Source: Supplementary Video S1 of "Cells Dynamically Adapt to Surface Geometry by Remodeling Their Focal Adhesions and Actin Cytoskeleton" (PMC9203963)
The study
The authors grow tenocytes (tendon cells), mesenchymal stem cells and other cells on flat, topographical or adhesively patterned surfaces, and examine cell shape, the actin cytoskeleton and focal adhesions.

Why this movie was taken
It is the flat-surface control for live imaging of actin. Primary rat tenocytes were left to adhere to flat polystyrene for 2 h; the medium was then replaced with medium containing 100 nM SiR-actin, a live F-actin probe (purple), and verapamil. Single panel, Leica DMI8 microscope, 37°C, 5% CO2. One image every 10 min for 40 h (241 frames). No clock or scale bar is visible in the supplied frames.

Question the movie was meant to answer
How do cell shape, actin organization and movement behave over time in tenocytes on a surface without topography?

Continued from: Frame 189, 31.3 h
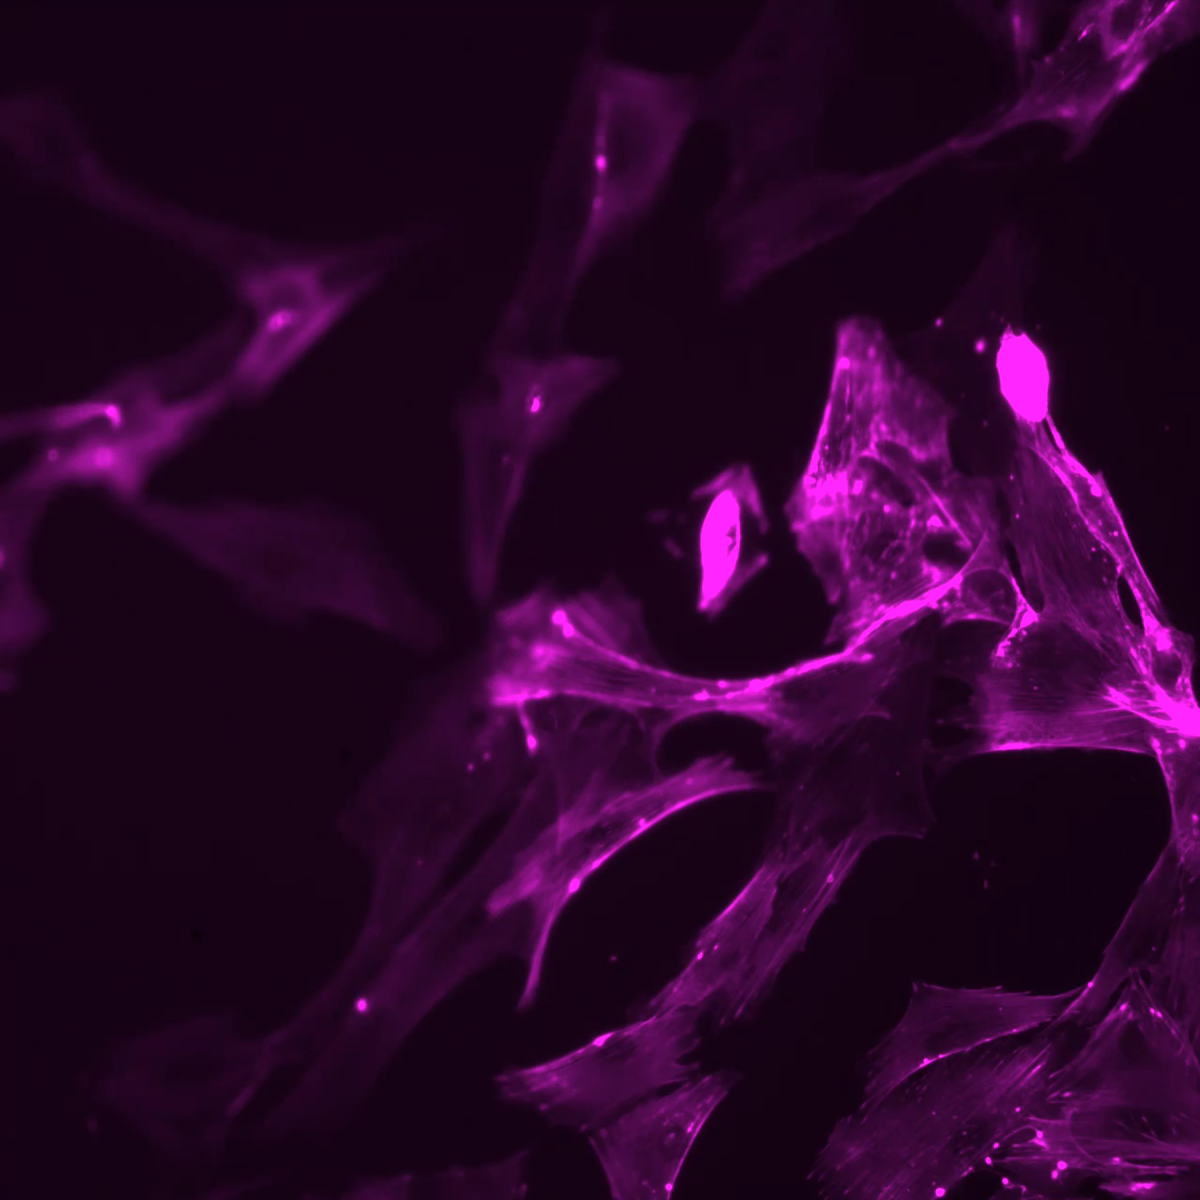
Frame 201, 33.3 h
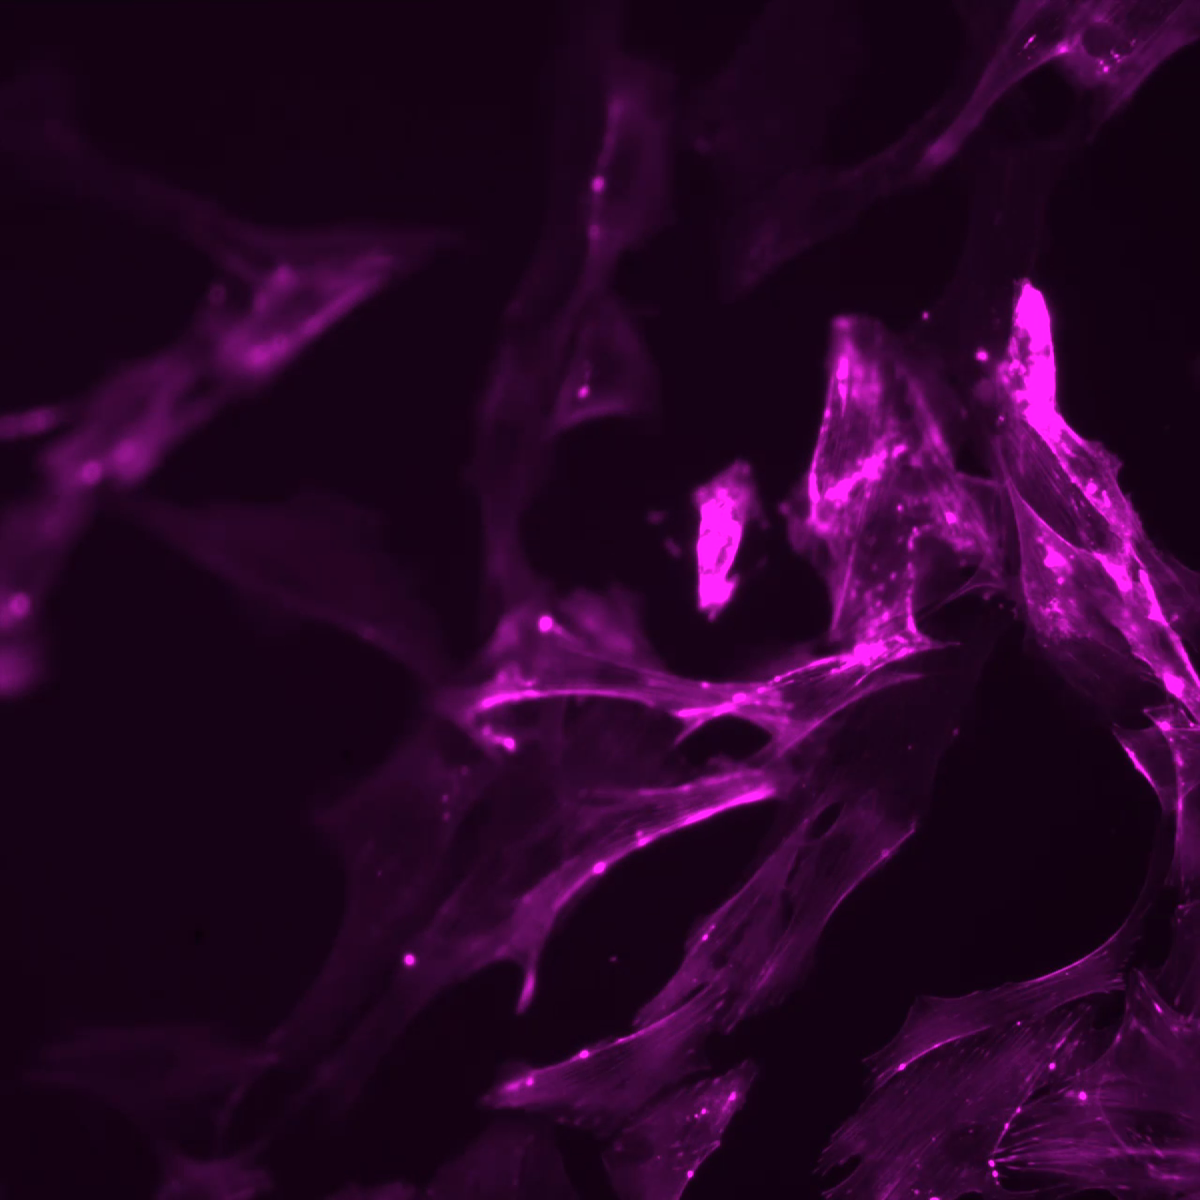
The former triangle loses its anchors one after another, and recoils. Between 31.7 and 31.8 h its lower margin lets go of the central network's pale sheet, and the parallel bundles swing oblique, now held between the sisters' corner and the right-edge junction. That span lasts until 32.5 h. By 32.7 h the right-edge end has let go and F-actin is packed into a dense block beside the sisters; the lower-right cells' process shortens away from the same junction, as expected if both had been pulling on it. By 33.0 h the bright block lies against the neighbouring spindle, and by 33.3 h a thin, bundle-lined lamella fans out there, if this is the same cell. Myosin tension probably exceeded adhesion at each contact in turn. The sisters' edge also withdraws, opening a gap, so contact-based anchorage is temporary too.

The upper-right sphere tapers and lengthens along the spindle, losing its smooth outline. Contact probably gives it the foothold its free-side processes never kept.

The lower pale daughters draw further apart as a small triangle and a slender strand. The unpolarized cell becomes ragged and clumpy without moving; failing health is possible.

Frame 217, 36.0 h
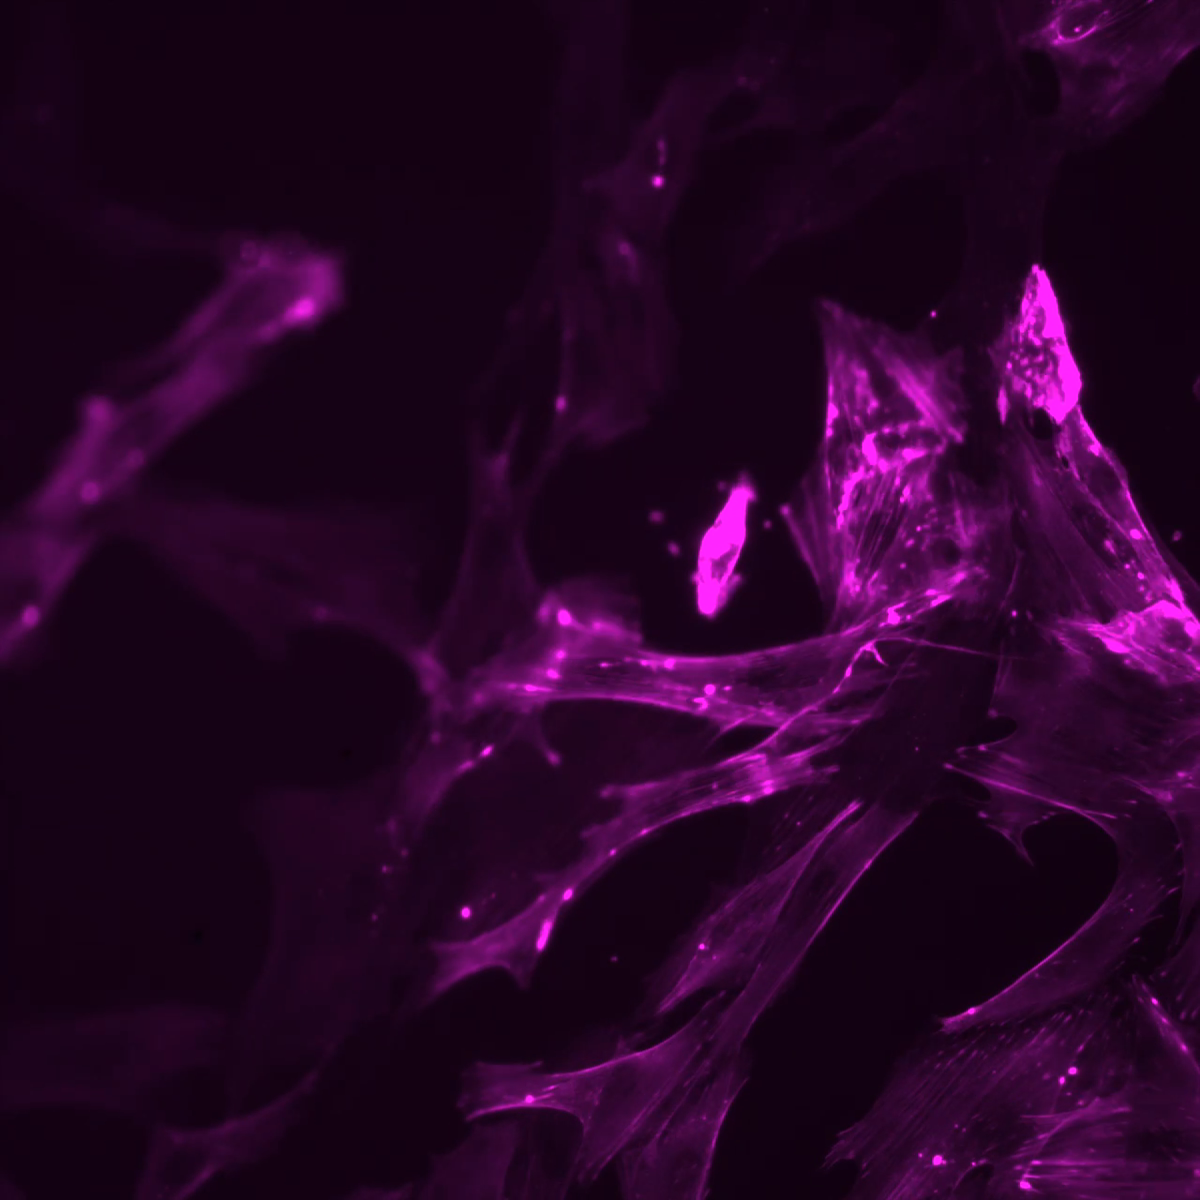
A tenocyte from the former triangle's group reoccupies the gap left by the recoil, again using contact as its anchor. The puncta-bearing lamella beside the right-hand spindle shifts down to the right-edge junction by 33.8 h, then fans toward the central network. By 35.2 h it has weak, roughly parallel bundles; by 36.0 h its leading side breaks into thin, bundle-lined processes, suggesting attachment at scattered points. A separate thin sheet fills the space between sisters and spindle, so spreading continues even where anchorage failed. Which sheet belongs to the former triangle is uncertain.

The upper-right sphere broadens and its saturated F-actin becomes patchy, consistent with slow flattening against the spindle; this further weakens the death reading.

Mitosis continues among the faint upper cells. An upper central cell is a rimmed body at 33.8 h and two-lobed at 34.2 h, and has largely flattened by 34.7 h. Its pale polygonal neighbour rounds into a rimmed sphere at 34.8 h and flattens again by 35.7 h, probably also dividing. At upper left, a pale cell overlying the spindle's end becomes a rimmed sphere at 35.7 h just as the long horizontal process there vanishes. That process was therefore the pale cell's, lost to rounding, while the spindle's own end brightens with F-actin. The unpolarized cell narrows again without moving.

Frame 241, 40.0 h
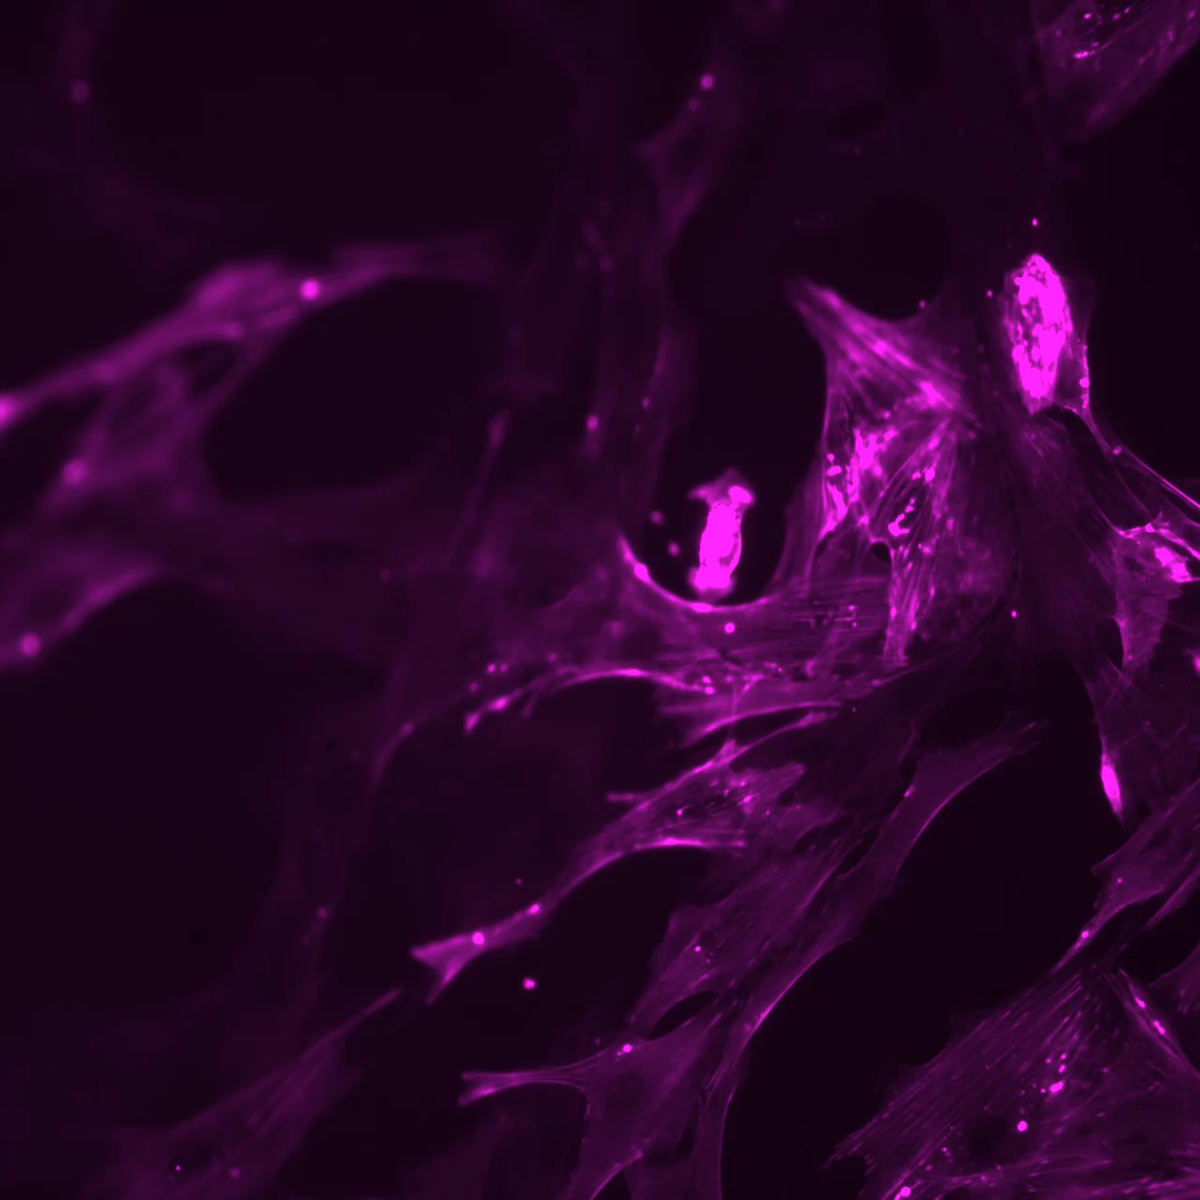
The tenocytes end the 40 h still dividing and still trading one anchorage for another. Beside the right-hand spindle a cell contracts at 36.8 h and is two by 37.5 h, and a pale cell at the left end of the central network is a rimmed body at 37.5 h, two by 38.0 h and already flat at 38.3 h, so mitosis has not stopped with crowding.

The thin sheet near the right-edge junction holds a concave lower margin until about 38.7 h, then narrows while touching the pale end of the lower central spindle. Between 39.8 and 40.0 h that contact parts: the sheet shrinks within 10 minutes into a tongue with an F-actin-rich tip, and the spindle is left with a frayed end. Contraction outlasting adhesion at a shared contact would explain both. The sisters' bundles converge on their upper junction while their lower margin notches into separate legs, suggesting that tension concentrates on fewer attachments.

At upper left, pale processes reappear on both sides of the spindle's end by 37.0 h, probably the rounded pale cell's daughters respreading. The central network arches beneath the long-unpolarized cell, which shortens and gains a ragged cap but stays put; failing health remains possible.

The upper-right sphere withdraws its pointed tip after 38.7 h and becomes a mottled oval with a thin margin, so its flattening is not steady. Across this flat surface order stays mainly local, with at most a weak common diagonal.

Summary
Tenocytes on this surface set shape through a contest between protrusion, myosin tension and adhesion, which mitosis repeatedly resets. At 0 h, about 2 h after seeding, most were separate discs, compact cells or spindles. Most broke symmetry by 6 h, along differing axes. Parallel actin bundles often marked elongated cells, but the axes were reversible: the early spindle lost both tips by 10.8 h and rebuilt roughly perpendicular to its former axis by 12.8 h.

Mitosis recurred from about 1 h to 38 h. Cells typically rounded within 10 to 20 minutes, became two well within an hour, and daughters flattened or tapered within about two hours. As cells accumulated, contact increasingly shaped them. Some daughters stretched along neighbours (20.5 h), and a cell anchored between neighbours built taut, parallel bundles (31.3 h), then lost its anchors one by one between 31.8 and 33.0 h. By 40 h cells formed a locally aligned, overlapping network with gaps. Early brightening partly reflects probe uptake.

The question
The movie answers largely for shape and actin. Shape is variable and reversible: the 0, 12.8 and 22.5 h frames show discs, spindles, polygons and rounded cells. Actin shifts between diffuse signal, edge bundles, parallel bundles and dense or clumped accumulations; the bundles align within cells and between some neighbours, but only weakly across the field (30.0 and 40.0 h). Movement is mostly extension, retraction and short displacement without an obvious shared direction, while the long-unpolarized cell hardly moves.

The background here shows no relief, whereas the companion movie shows a fibrous, grooved substrate, so this is very probably the flat surface. The alignment order of elongated outlines (0 random, 1 parallel) pools to about 0.3 to 0.5 here, rising as cells crowd, against 0.7 to 0.9 on the imprint, where cells mostly follow the substrate's fibres. Each field holds few cells and touching cells merge, so the difference is clear but its size is rough. Speed was not measured, saturation and defocus hide actin, and SiR-actin may alter the cells: in other lines SiR-actin thickened stress fibres, and adding verapamil produced intracellular aggregates and signs of stress [PMC12684325].

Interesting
First, some daughters reuse the mother's axis (28.5 to 30.0 h), where tails or strands survived rounding, though one pair had already diverged by 31.3 h. Elsewhere, retraction fibres guide daughters back over the mother's footprint [PMC7614879], so residual adhesions may store direction briefly without topography. Moderately sure, from a few cells. Test: label integrin or paxillin, cut the strands by laser and compare daughter angles.

Second, neighbours seem to act as temporary anchors. The former triangle formed parallel bundles between contacts (31.3 h), then recoiled as these let go (31.8 to 32.7 h); a sheet and a spindle parted in the same way at 40.0 h. Moderately sure of the mechanics, less sure of cell identity after 29.5 h. Test: traction microscopy, junction ablation, N-cadherin blocking and lower seeding density.

Third, some cells rounded or stayed compact without visible division. The early spindle, later the former triangle, rounded at 13.3 h, stretched without a clear waist and respread as one cell; it rounded again at 28.3 h, when a hidden division is possible. The upper-right sphere came from two neighbours that contracted together (9.8 h), and the long-unpolarized cell kept an intense perinuclear signal. Failed cytokinesis, detachment, poor health or probe toxicity could explain them. Low confidence in any one cause. Test: nuclear and viability markers, probe and verapamil dose series, and label-free controls.

